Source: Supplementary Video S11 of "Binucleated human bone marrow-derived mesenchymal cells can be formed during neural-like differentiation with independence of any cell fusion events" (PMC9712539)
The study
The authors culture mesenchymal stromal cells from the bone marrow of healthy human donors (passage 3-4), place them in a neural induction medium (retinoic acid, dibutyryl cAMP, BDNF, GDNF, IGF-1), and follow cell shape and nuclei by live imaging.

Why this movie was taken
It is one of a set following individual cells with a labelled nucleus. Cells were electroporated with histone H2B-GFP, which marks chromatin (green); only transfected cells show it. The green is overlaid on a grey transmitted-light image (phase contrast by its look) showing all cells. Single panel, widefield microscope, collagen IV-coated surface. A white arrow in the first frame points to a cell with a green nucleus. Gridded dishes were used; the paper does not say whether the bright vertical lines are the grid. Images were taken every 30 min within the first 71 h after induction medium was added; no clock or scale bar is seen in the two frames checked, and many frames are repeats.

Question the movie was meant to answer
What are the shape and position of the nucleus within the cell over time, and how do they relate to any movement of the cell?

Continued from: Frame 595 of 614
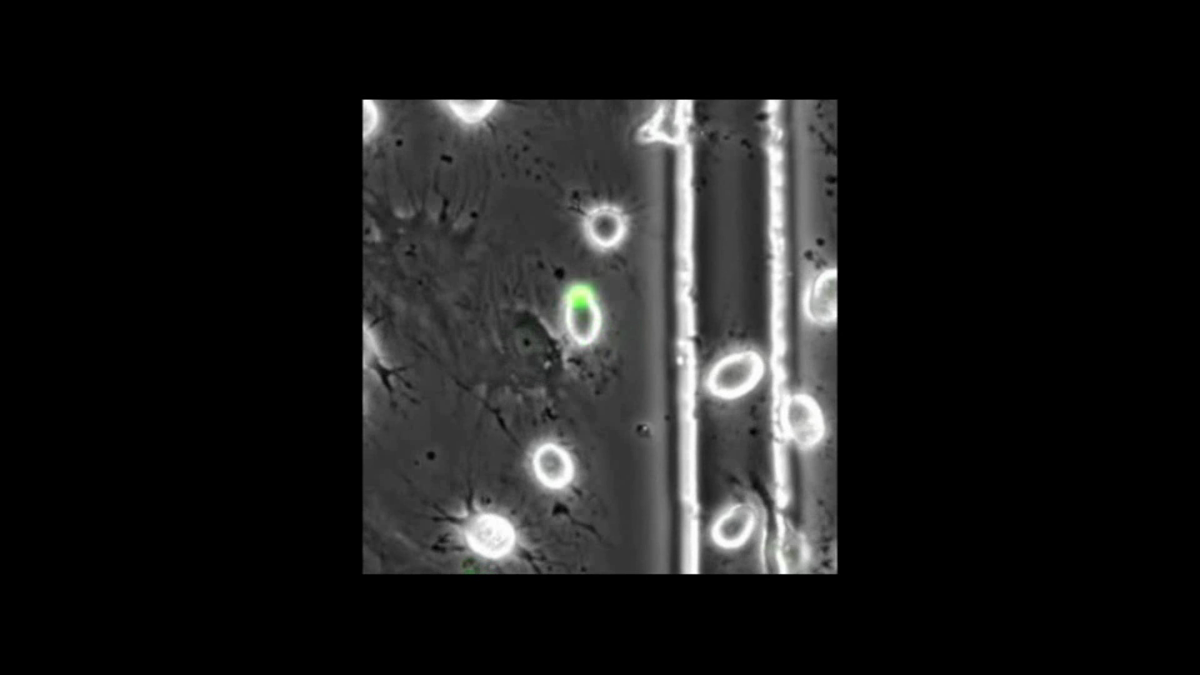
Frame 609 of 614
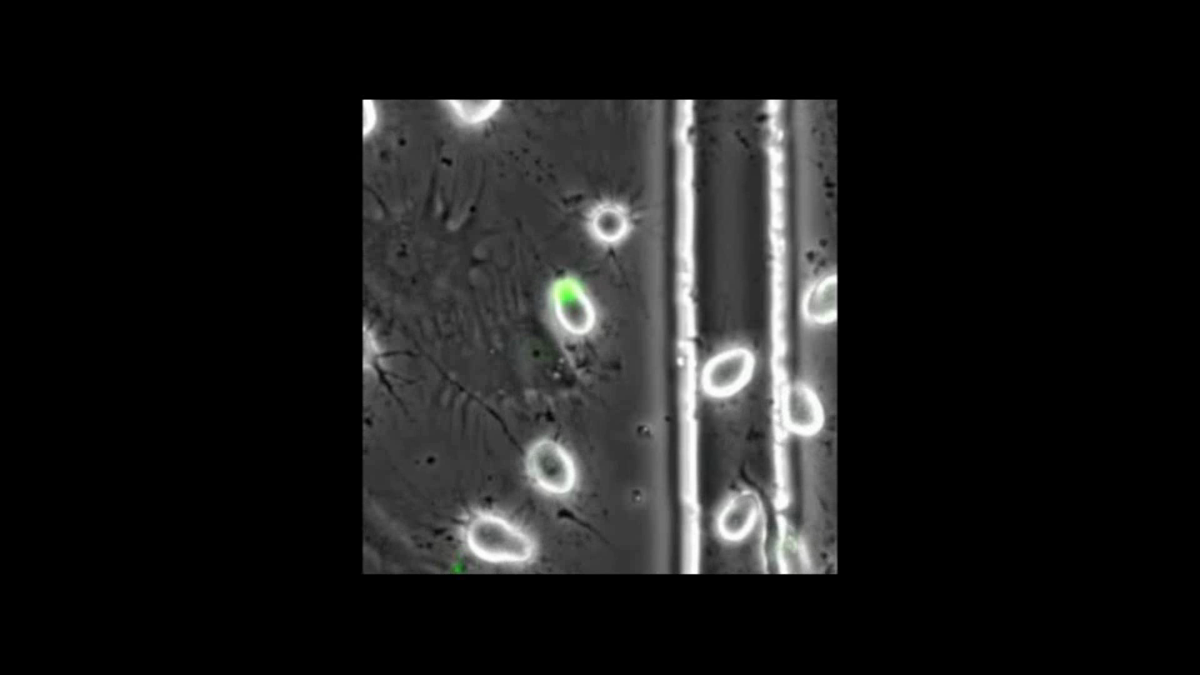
The fringed neighbour stays spread, so its recovery of adhesion is sustained over this interval. The dark, thicker cytoplasm around its nucleus thins until mainly the nucleolus and faint H2B-like tint mark it, as expected if the cell flattens further.

The marked cell remains rounded beside it, so the two are responding differently in the same medium. It tilts, swinging its H2B-labelled pole over the neighbour's side, and then edges along by a fraction of its length with the nucleus toward the front. The nucleus first tapers into the cytoplasm, then ends more bluntly, through relaxation or tilt. It lies along the neighbour's margin, so contact could guide it, but pivoting on weak adhesions suffices. The mass stays single.

The multipolar cell's bright body loses height, then pushes out a blunt lobe, while the cell below enlarges with a weaker halo, suggesting slight flattening. A long strand running toward it stands out again, probably a surviving fibre rather than rapid outgrowth. The angular cell at the groove's edge vanishes between images, having detached or moved out of view.

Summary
The bone-marrow stromal cells hold a spread shape by balancing actomyosin tension against adhesion to collagen IV. After induction this balance shifts toward retraction, probably through weaker stress fibres and adhesions; in vascular smooth muscle, raised cAMP lowers Rho activity, removes stress fibres and condenses the cytoplasm (PMC4312355). The movie holds 80 distinct images, so at 30 min each it covers about 40 h. Times below count from its first image.

The marked cell starts as a spindle with an elliptical interphase nucleus. By frame 55 (about 3.5 h) its body has contracted and its H2B-labelled nucleus is displaced and pinched. By frame 133 (8.5 h) the nucleus occupies one pole, and the inner tail is lost by frame 171 (11 h). The cell then repeatedly pivots and shifts, briefly becoming a sphere with an apparently central nucleus near frames 255 and 363 (16.5 and 23.5 h). From frame 379 (24.5 h) it stays polar, swinging until the end without respreading.

Neighbours retract at very different times, some leaving long processes. At least two respread: a far, two-ended cell flattens between frames 287 and 341 (about 18.5-22 h), and the fringed neighbour at frames 579-595 (37.5-38.5 h). The marked nucleus shows no division or fragmentation.

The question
The movie answers this partly. It clearly shows the nucleus changing from a smooth, aligned ellipse (frame 1) to a displaced, pinched form (frames 55-95), then to a ball, cap or crescent, usually at one pole (frames 133-609). Early displacement occurs while the body barely travels, so it does not require migration. Later, nucleus and cell axis often turn together (frames 309, 433-463), suggesting pivoting. In related stromal cells, nuclei changed place while the body's projections stayed fixed, which argued against rotation there (PMC10848534); the marked cell has no clear fixed projections to test this.

The nucleus is in front during the clearest travel, about one cell length by frame 325, and again at frame 595. It faces away from the coming movement at other times (frames 349, 363, 555). Of 17 shifts larger than a fifth of a cell length with a clear nuclear pole beforehand, it already faced the direction of movement in nine and away in six. After the move it was in front in 13, although pivoting alone would favour that. The cell ends only about half a cell length from its position at frame 55. A front nucleus is therefore common but does not reliably predict direction here. Sparse sampling, saturated label and a two-dimensional view leave nuclear translocation, whole-cell rolling, and true shape change versus tilt unresolved.

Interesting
Neuron-like processes can arise by retraction. Cells draw in between anchored strands (frames 171-209, 349, 463), so these outlines need not mean neurite growth. Whether such shapes come from retraction or active extension is a known dispute for these cells, and active extension has also been reported (PMC10848534). I am fairly confident of retraction for the cells named, less so for every process. Membrane and paxillin labels, imaged every minute, would show whether tips stay fixed while bodies recede; inhibiting myosin should reduce the effect.

Rounding can reverse, at different times in different cells. The far cell loses its halo and flattens by frame 341 after about half a day rounded, and a flat cell remains there to the end; the fringed neighbour does so by frame 595, regaining a visible nucleus and nucleolus, while the marked cell beside it stays round. Reversal is clear; its cause is unknown. It could reflect differing adhesion, contractility or response to induction. Live actin and adhesion reporters, traction measurements and later marker staining of the same cells could distinguish these.

Rounded cells remain mechanically active. The cell below repeatedly stretches and recompacts (frames 325-349, 549), then blebs and smooths without visible death (frames 563-595). Cycles of cortical contraction are likely, but 30-min sampling cannot give a rhythm. Faster imaging of myosin and calcium, with ROCK inhibition and a death reporter, would test this.

